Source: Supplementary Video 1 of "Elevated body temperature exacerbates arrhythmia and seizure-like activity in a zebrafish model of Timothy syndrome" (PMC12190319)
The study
The authors made zebrafish carrying a G419R substitution in cacna1c, which encodes the pore-forming subunit of the L-type calcium channel CaV1.2. It corresponds to the human G406R mutation of Timothy syndrome 2. They examine heart, brain and behaviour.

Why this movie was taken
It compares neural activity between genotypes. Top (WLT): one example wild-type larva. Bottom (MUT): one example mutant (in this paper, homozygous). Neurons express the calcium sensor GCaMP6s in their nuclei (elavl3:H2B-GCaMP6s); fluorescence rises with calcium. Larvae were embedded in agarose and filmed by epifluorescence at 0.5 Hz for 5 min, so the 150 frames should be about 2 s apart. The matching figure used larvae 6 days post fertilization. Signal is pseudocoloured; no colour key, clock or scale bar is visible in the frames supplied.

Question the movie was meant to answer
How does GCaMP fluorescence in the brain change over the recording in each larva, and does this differ between the genotypes?

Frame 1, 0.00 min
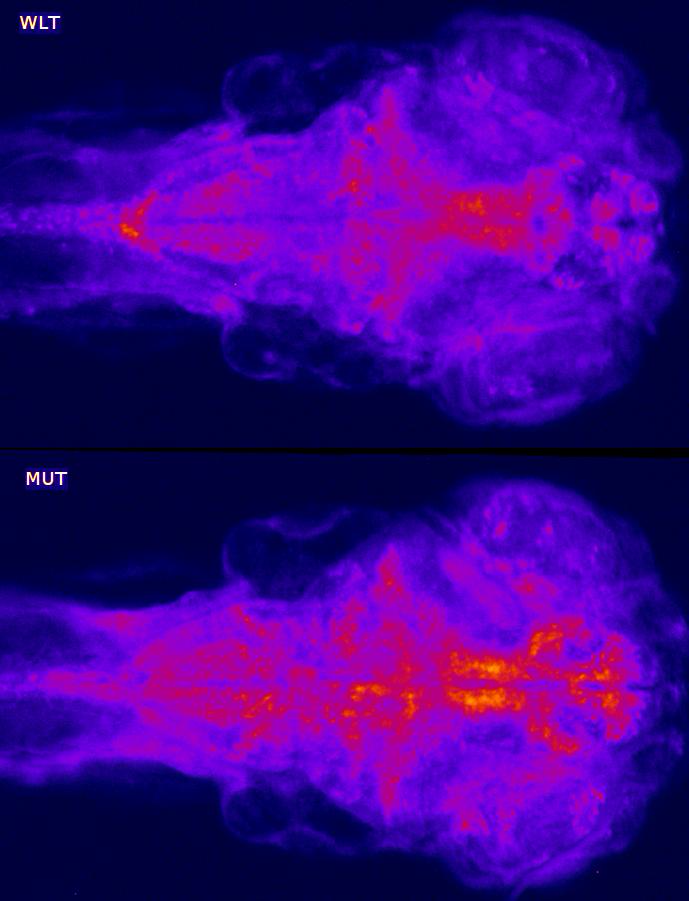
Each larva's brain is a network of neurons whose firing opens voltage-gated calcium channels, including CaV1.2, which helps couple depolarization to calcium entry and gene expression. In other systems, the equivalent human substitution slows inactivation of the channel, so calcium entry outlasts its normal limit. The experiment asks whether this changes brain-wide activity, though development and circuit compensation could make the outcome more than simple excess calcium. H2B-GCaMP6s reports calcium reaching neuronal nuclei, so it follows bursts over seconds rather than single spikes.

Both brains already carry signal from the spinal cord through the hindbrain, between the ear vesicles, to the forebrain between the eyes. In the wild type, the strongest signal lies at the hindbrain–spinal cord junction and in a midline region between the eyes, probably diencephalon or midbrain. The mutant has higher signal in paired midline clusters there, in arcs of the forebrain, and in patches near the cerebellar region and hindbrain, some of them asymmetric across the midline. Ongoing activity or raised resting calcium could explain this, but so could sensor expression, focal depth or display scaling. One frame cannot separate these; changes within each larva over time will be more informative.

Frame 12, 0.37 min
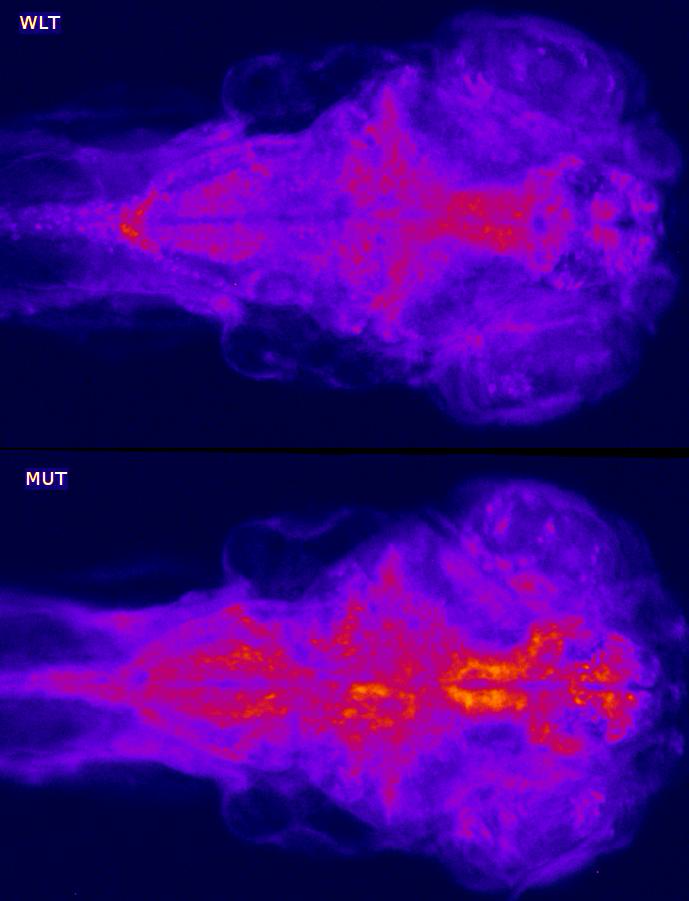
The mutant's hindbrain neurons enter a coordinated calcium rise at the end of this interval, as the animal moves an eye. For about 18 s the hindbrain holds steady while the forebrain fades. Forebrain signal then turns upward about 2–4 s before the hindbrain, and in the last 2 s GCaMP6s climbs steeply in the hindbrain on both sides, in the off-midline patch near the cerebellar region, in the paired clusters between the eyes and at the start of the spinal cord. One eye rotates in that same step. Eye rotation with hindbrain and spinal recruitment suggests premotor networks driving a movement attempt; in restrained wild-type larvae, most attempted turns go with the gaze and often follow a saccade within a second [PMC5608914].

Overall eye and ear brightness hardly changes, which argues against a change in illumination. Sensor expression cannot change this fast, so at least part of the mutant's signal is dynamic. Slower CaV1.2 inactivation could prolong such a burst, but altered circuit excitability could also trigger it. The wild-type brain only dims slightly, along with its eyes, though 22 s is too short to say it lacks similar events.

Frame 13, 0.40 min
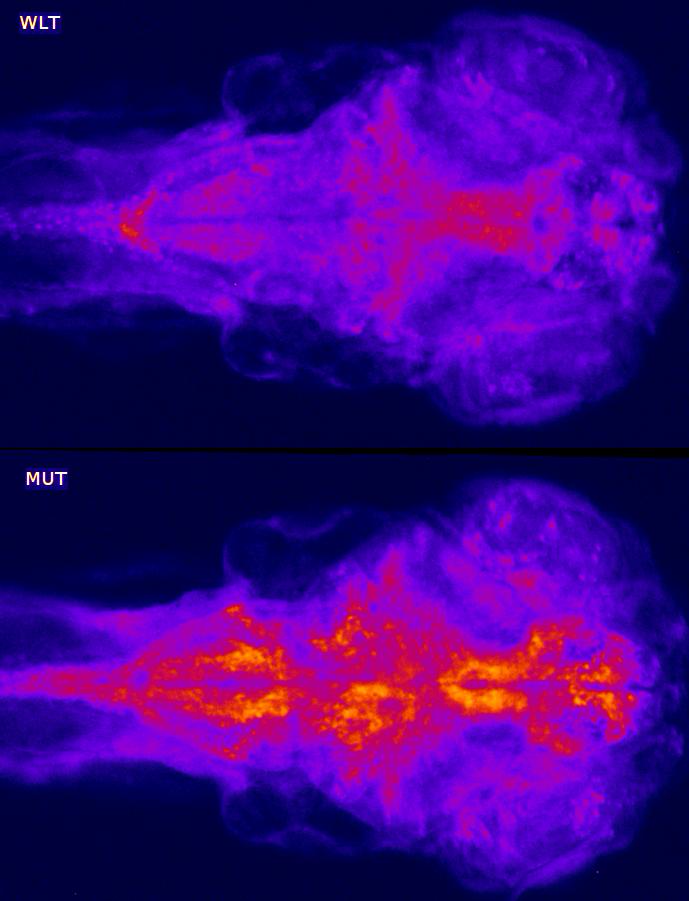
The mutant's coordinated calcium rise is still building and now spans the brain from spinal cord to forebrain. In about 2 s, H2B-GCaMP6s signal climbs steeply, by about a fifth to a quarter, in the paired columns flanking the hindbrain midline and at the start of the spinal cord, with smaller clusters farther out joining. The patch near the cerebellar region grows, and neurons across the midline from it join at a lower level, so the earlier asymmetry persists. The paired clusters between the eyes and parts of the forebrain rise more modestly. The second eye now rotates while the ear vesicles stay put, so the eyes are moving within a nearly still head.

This bilateral pattern, with spinal recruitment and eye movement, fits hindbrain premotor networks firing around a movement attempt through shared drive or commissural coupling; 2 s sampling cannot show whether brain activity or movement came first. Nuclear calcium and the sensor lag behind firing, so the climb need not mean that firing is still increasing. The rising phase cannot test for slowed CaV1.2 inactivation; the decay would be more informative, though sensor kinetics and continued firing also shape it. The wild-type brain is essentially unchanged.

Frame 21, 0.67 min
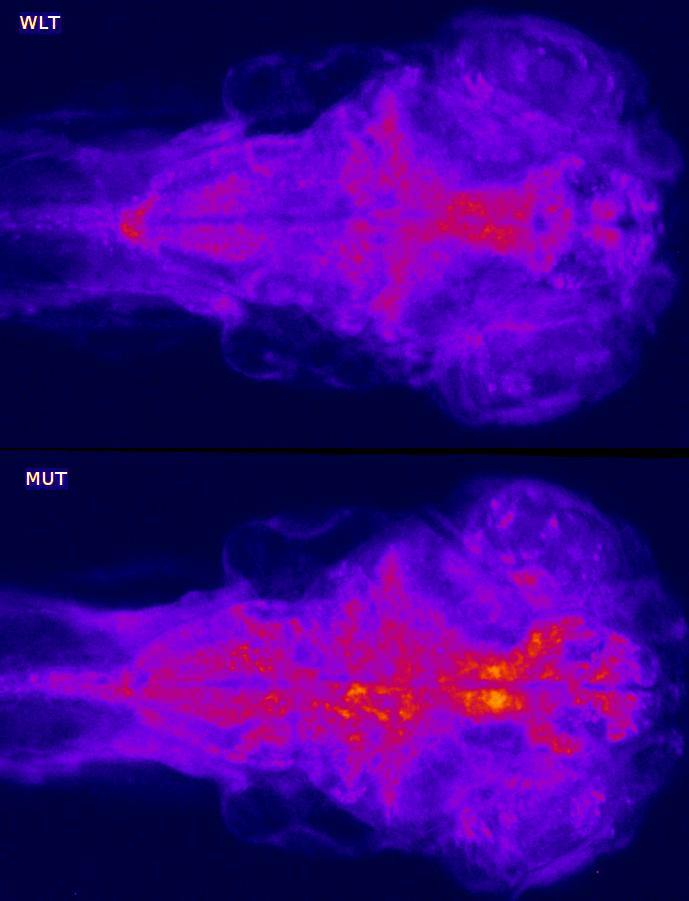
The mutant's calcium burst ends on its own, and its brain returns toward the uneven pattern seen before it. H2B-GCaMP6s signal levels off for about 2 s, drops quickly over the next 6–8 s, then changes little. The hindbrain columns and outlying clusters lose most of their added signal, as does the weaker side of the cerebellar-region pair. The stronger side shrinks but persists, and the paired clusters between the eyes contract to their forward part, so these neurons probably keep firing or have higher resting calcium or sensor levels.

Firing has probably fallen, letting pumps and exchangers clear calcium and the nuclear signal follow. A fall over several seconds is within what this slow sensor could produce after a brief burst, so it does not by itself show delayed CaV1.2 inactivation. The mutation may act more on how readily bursts start, but that is a guess. The wild-type brain stays nearly steady, offering no comparable decay.

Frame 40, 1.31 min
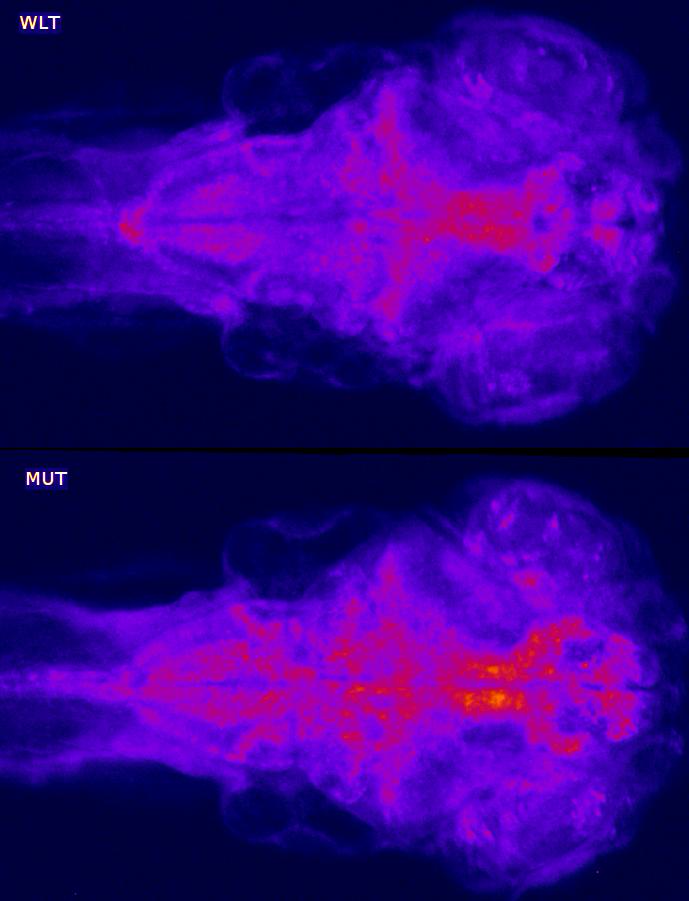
Both brains now show a coordinated burst: a brief one in the wild type at about 0.91 min, then a second, weaker burst in the mutant. In the wild type, H2B-GCaMP6s signal rises within about 4 s in the spinal cord, along the hindbrain, near the cerebellar region on both sides but more on one, and in the midline region between the eyes. The gain is up to about 13% near the cerebellar region and smaller in the hindbrain columns, and it is largely gone in about 6–8 s. Wild-type circuits can therefore also be recruited together, so the mutant's burst is not a different kind of event.

In the mutant, a small hindbrain rise near 0.74 min is followed by a larger one at 1.01 min in the hindbrain columns, spinal cord, a strip along the midline and the paired clusters between the eyes. Its eyes move again in that step, which supports a link to attempted movement. About two-thirds of the added hindbrain signal is gone 6 s later. This burst is less lopsided than the first, so its participants vary.

The asymmetric patch has largely faded, so its earlier persistence mostly reflected lingering activity or calcium rather than sensor level. Part of the slow dimming is shared with the eyes and ear vesicles and is probably bleaching.

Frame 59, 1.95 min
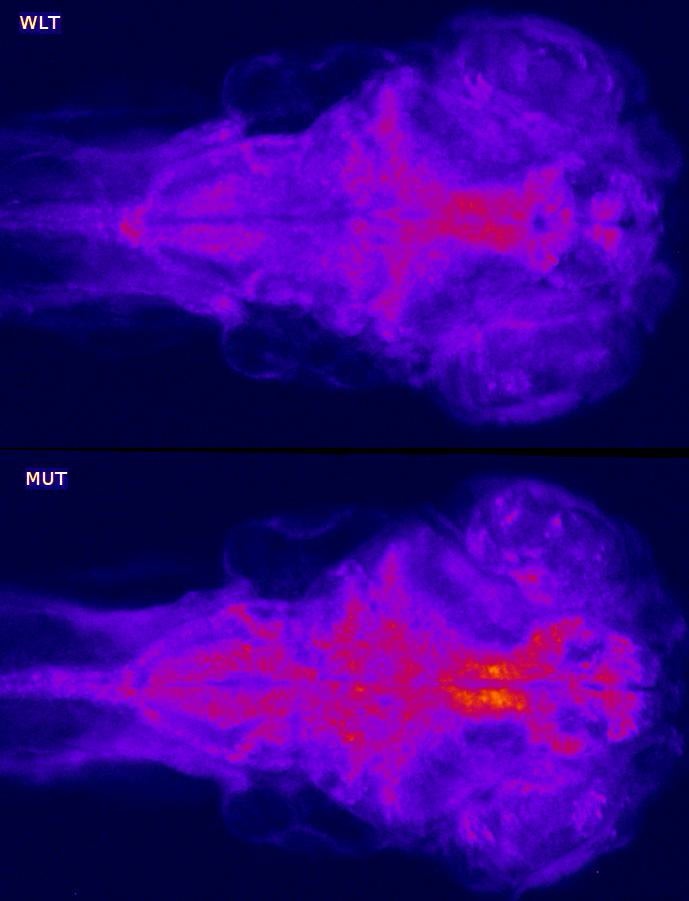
The mutant's brain enters its longest active spell so far, with brain-wide recruitment that the forebrain sustains and the hindbrain repeats in pulses. At about 1.41 min, H2B-GCaMP6s signal climbs together, by roughly a tenth, in the hindbrain columns, both sides near the cerebellar region, the paired clusters between the eyes and the forebrain arcs. The hindbrain then partly falls back within about 6 s while the forebrain keeps rising. A further rise peaks around 1.64–1.68 min and again includes hindbrain and spinal cord, with the forebrain at its highest of the spell. Both drop over the next 6 s or so. A small rise led by the spinal cord and hindbrain comes at 1.95 min. The eyes move at each of these three steps, so activity and attempted movement appear linked, although which drives which is not shown.

The different time courses suggest several excitable populations that can be recruited together but sustain firing differently. The forebrain plateau probably reflects continued or repeated firing. Slower CaV1.2 inactivation could contribute by prolonging calcium entry, but this signal cannot separate the two. The wild-type brain shows no event of similar breadth here, only minor fluctuations near the cerebellar region.

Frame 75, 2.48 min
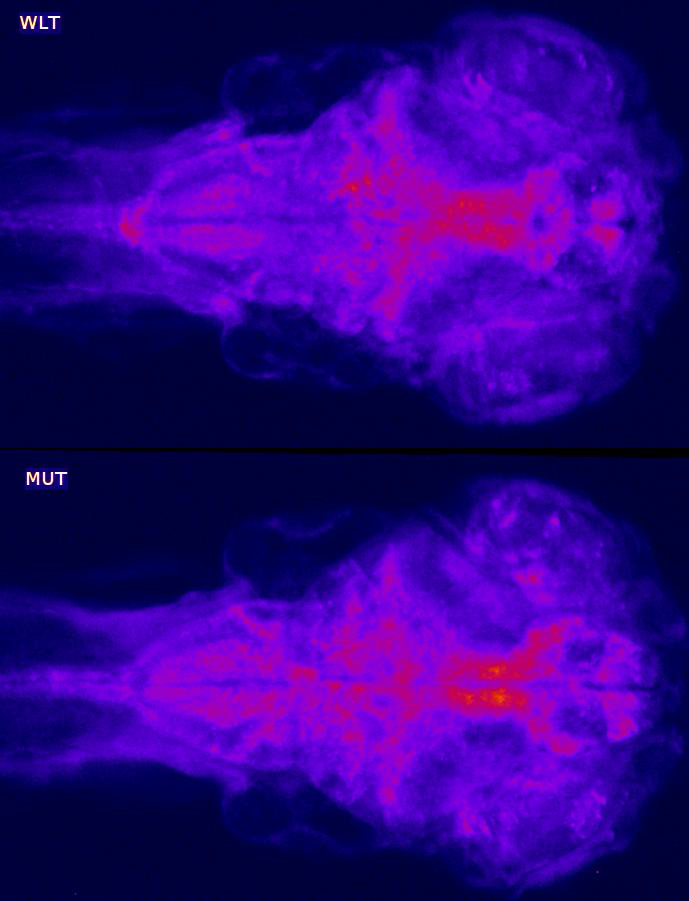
The mutant's brain winds down while the wild type fires a second, smaller coordinated event, weighted to one side. In the mutant, H2B-GCaMP6s signal falls across the hindbrain columns and cerebellar region, mostly by about 2.11 min, then drifts slowly lower. This pattern suggests that firing has dropped and that calcium is being cleared. One compact cluster near the cerebellar region brightens around 2.21 min and fades by 2.32 min, so small groups can still activate without recruiting the wider network. The paired clusters between the eyes also decline but remain the strongest site, with the forebrain arcs still partly raised.

In the wild type, signal rises at 2.42 min in the spinal cord, in a strip of hindbrain mainly on one side, and most strongly near the cerebellar region on that side, with a fainter rise across the midline. The spinal and hindbrain part is brief, while the cerebellar-region group is still raised at 2.48 min. This looks like a one-sided version of the wild type's earlier burst and could accompany an attempted turn, though no tail movement was recorded. Lopsided activation here is therefore not unique to the mutant. In this pair, the difference so far lies more in how often, how strongly and how widely activity spreads.

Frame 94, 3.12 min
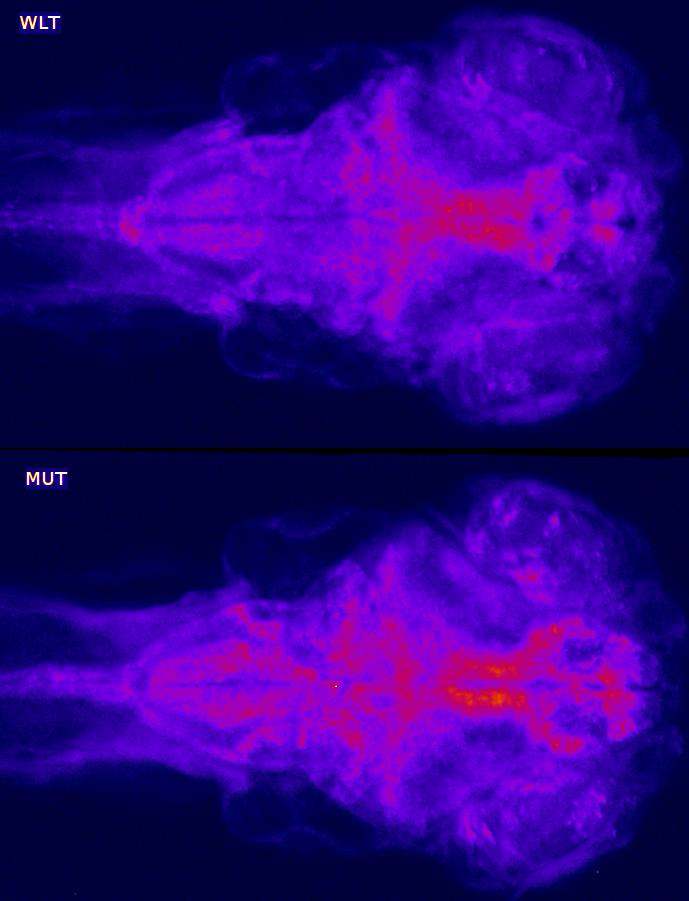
The mutant's brain re-enters activity in two brain-wide pulses, while the wild type's local activation dies out. In the first pulse, peaking near 2.58 min, H2B-GCaMP6s signal climbs in the spinal cord, hindbrain columns, outlying clusters, cerebellar region and the paired clusters between the eyes. The forebrain arcs lag: they climb for another 10 s or so, to a peak around 2.75 min, while the hindbrain is already falling. Both then decline until a second pulse at about 3.05–3.09 min lifts the spinal cord and hindbrain again, with the arcs following in the next few seconds. By 3.12 min the hindbrain is already fading. The eyes move at the start of each pulse, again pointing to attempted movement.

The hindbrain-first order differs from the mutant's first burst, when the forebrain turned upward slightly earlier, so coupling between excitable populations seems to vary. The raised signal at the end comes from this second pulse, not from one long plateau, which weakens prolonged CaV1.2 calcium entry as its explanation.

The wild-type neurons near the cerebellar region lose most of their added signal within about 6–12 s, with one small re-brightening near 2.95 min. This overlaps with the fall of the mutant's first burst, so a generally slower decay is not evident, though the events differ in size and region.

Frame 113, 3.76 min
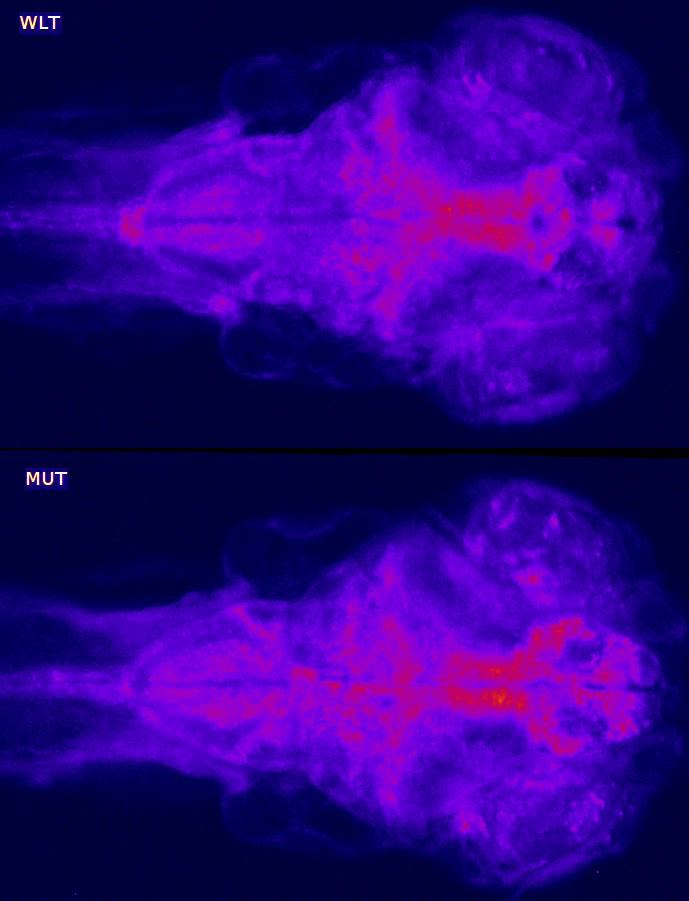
The wild-type brain shows a third brief event weighted to one side, followed by a fainter rise on the other, while the mutant's hindbrain quiets and its forebrain fluctuates. In the wild type, H2B-GCaMP6s signal near the cerebellar region on one side peaks around 3.42 min, with a smaller rise across the midline and a weak one in the spinal cord and nearby hindbrain, and fades by 3.56 min. The opposite side then strengthens to a lower peak near 3.69 min and has partly fallen by 3.76 min. In other larval zebrafish studies, populations in rhombomeres 2–3 alternate between left and right, over roughly 20 s per cycle in eye-fixed larvae, and bias gaze and turning [PMC5608914; PMC4841782]. These neurons could belong to that circuit, but one switch and no recorded tail movement leave this a guess.

In the mutant, signal drains from the hindbrain, its outlying clusters and the paired clusters between the eyes over about 25 s, then nearly levels off. The forebrain drops by about 3.4 min, then rises again around 3.5 min, as one eye moves, and near 3.76 min, without a matching hindbrain burst. Firing in the hindbrain is probably waning gradually; variable decay rates argue against reading CaV1.2 inactivation directly from them.

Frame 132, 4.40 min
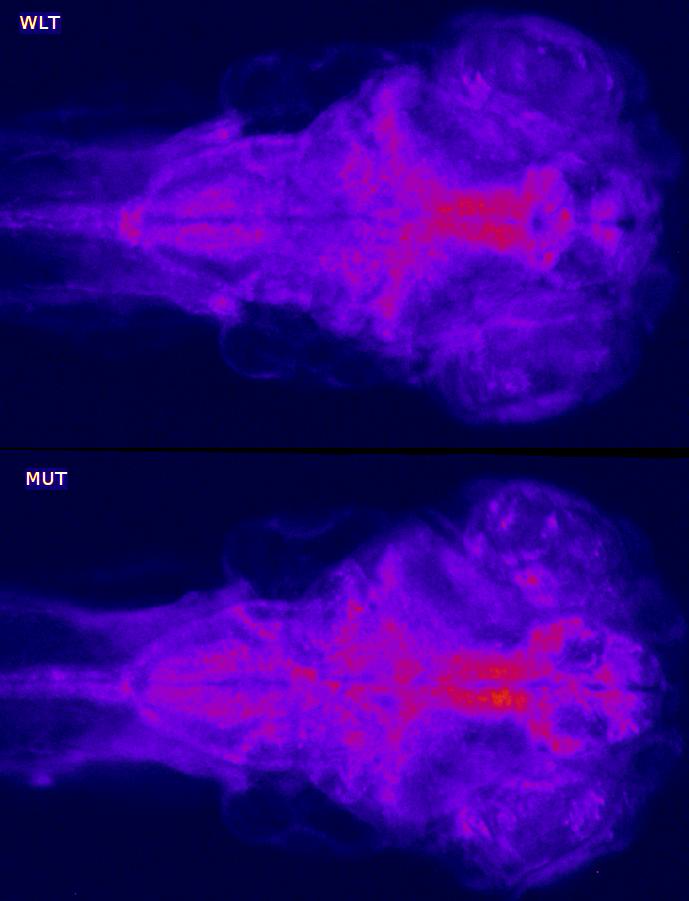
The mutant's forebrain first quiets, then the whole brain, forebrain included, joins a new moderate calcium rise. H2B-GCaMP6s signal in the forebrain arcs falls mostly by about 4.03–4.09 min and drifts lower until 4.23 min, while the hindbrain is nearly flat. At 4.26–4.33 min the hindbrain columns, spinal cord, scattered groups on both sides near the cerebellar region, the paired clusters between the eyes and the arcs all rise. The hindbrain climbs in the first 2 s and the paired clusters and arcs follow over the next 2–6 s, with forebrain gains at least as large. Both eyes rotate in that first step. By 4.40 min the rise has eased only slightly.

Forebrain and hindbrain are thus recruited in one sequence here rather than trading activity, which fits an attempted movement engaging the hindbrain first, although proprioceptive or visual feedback from the movement could also activate the forebrain.

In the wild type, the raised side near the cerebellar region re-brightens briefly around 3.83–3.86 min and loses its added signal by about 4.03 min. The opposite side then rises only faintly, too little to confirm left–right alternation. The rest of that brain stays nearly steady, so in this pair the mutant's activity still spreads more widely.

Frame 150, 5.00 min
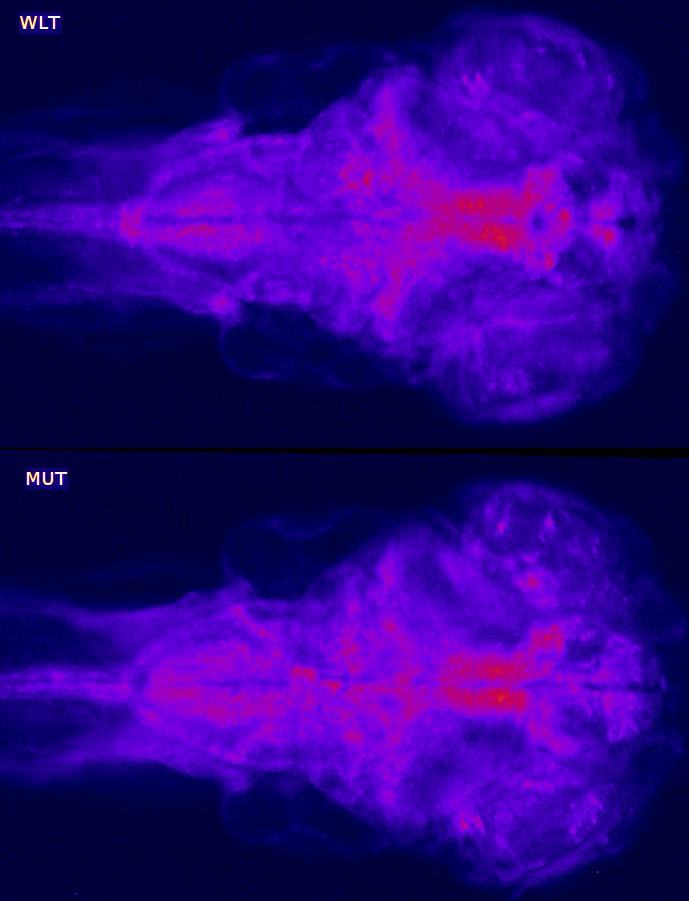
The mutant's last broad calcium rise winds down unevenly, while the wild type has one more small, spread-out event. In the mutant, H2B-GCaMP6s signal in both forebrain arcs falls mostly between 4.50 and 4.77 min. One arc partly recovers as a compact raised group by the end, while its partner stays low. One side of the hindbrain and cerebellar region and the paired clusters between the eyes also decline, the clusters contracting toward their forward part. The other side of the hindbrain holds or creeps up with the spinal cord, so populations disengage at different times; a slow shift of the trunk could contribute to the spinal change.

In the wild type, a small group near the cerebellar region brightens on one side around 4.87–4.90 min, with weaker rises across the midline, in the spinal cord and hindbrain, and at the front of the forebrain. The strongest group again lies on the side that dominated at 2.42 and 3.42 min, which does not support regular left–right alternation.

Over five minutes, both brains show spontaneous coordinated activity, but the mutant's is stronger, wider and more frequent, and accompanied by eye movements not detected in the wild type. Altered excitability, coupling or more frequent movement attempts could explain this; one larva per genotype cannot establish it or isolate CaV1.2 inactivation.

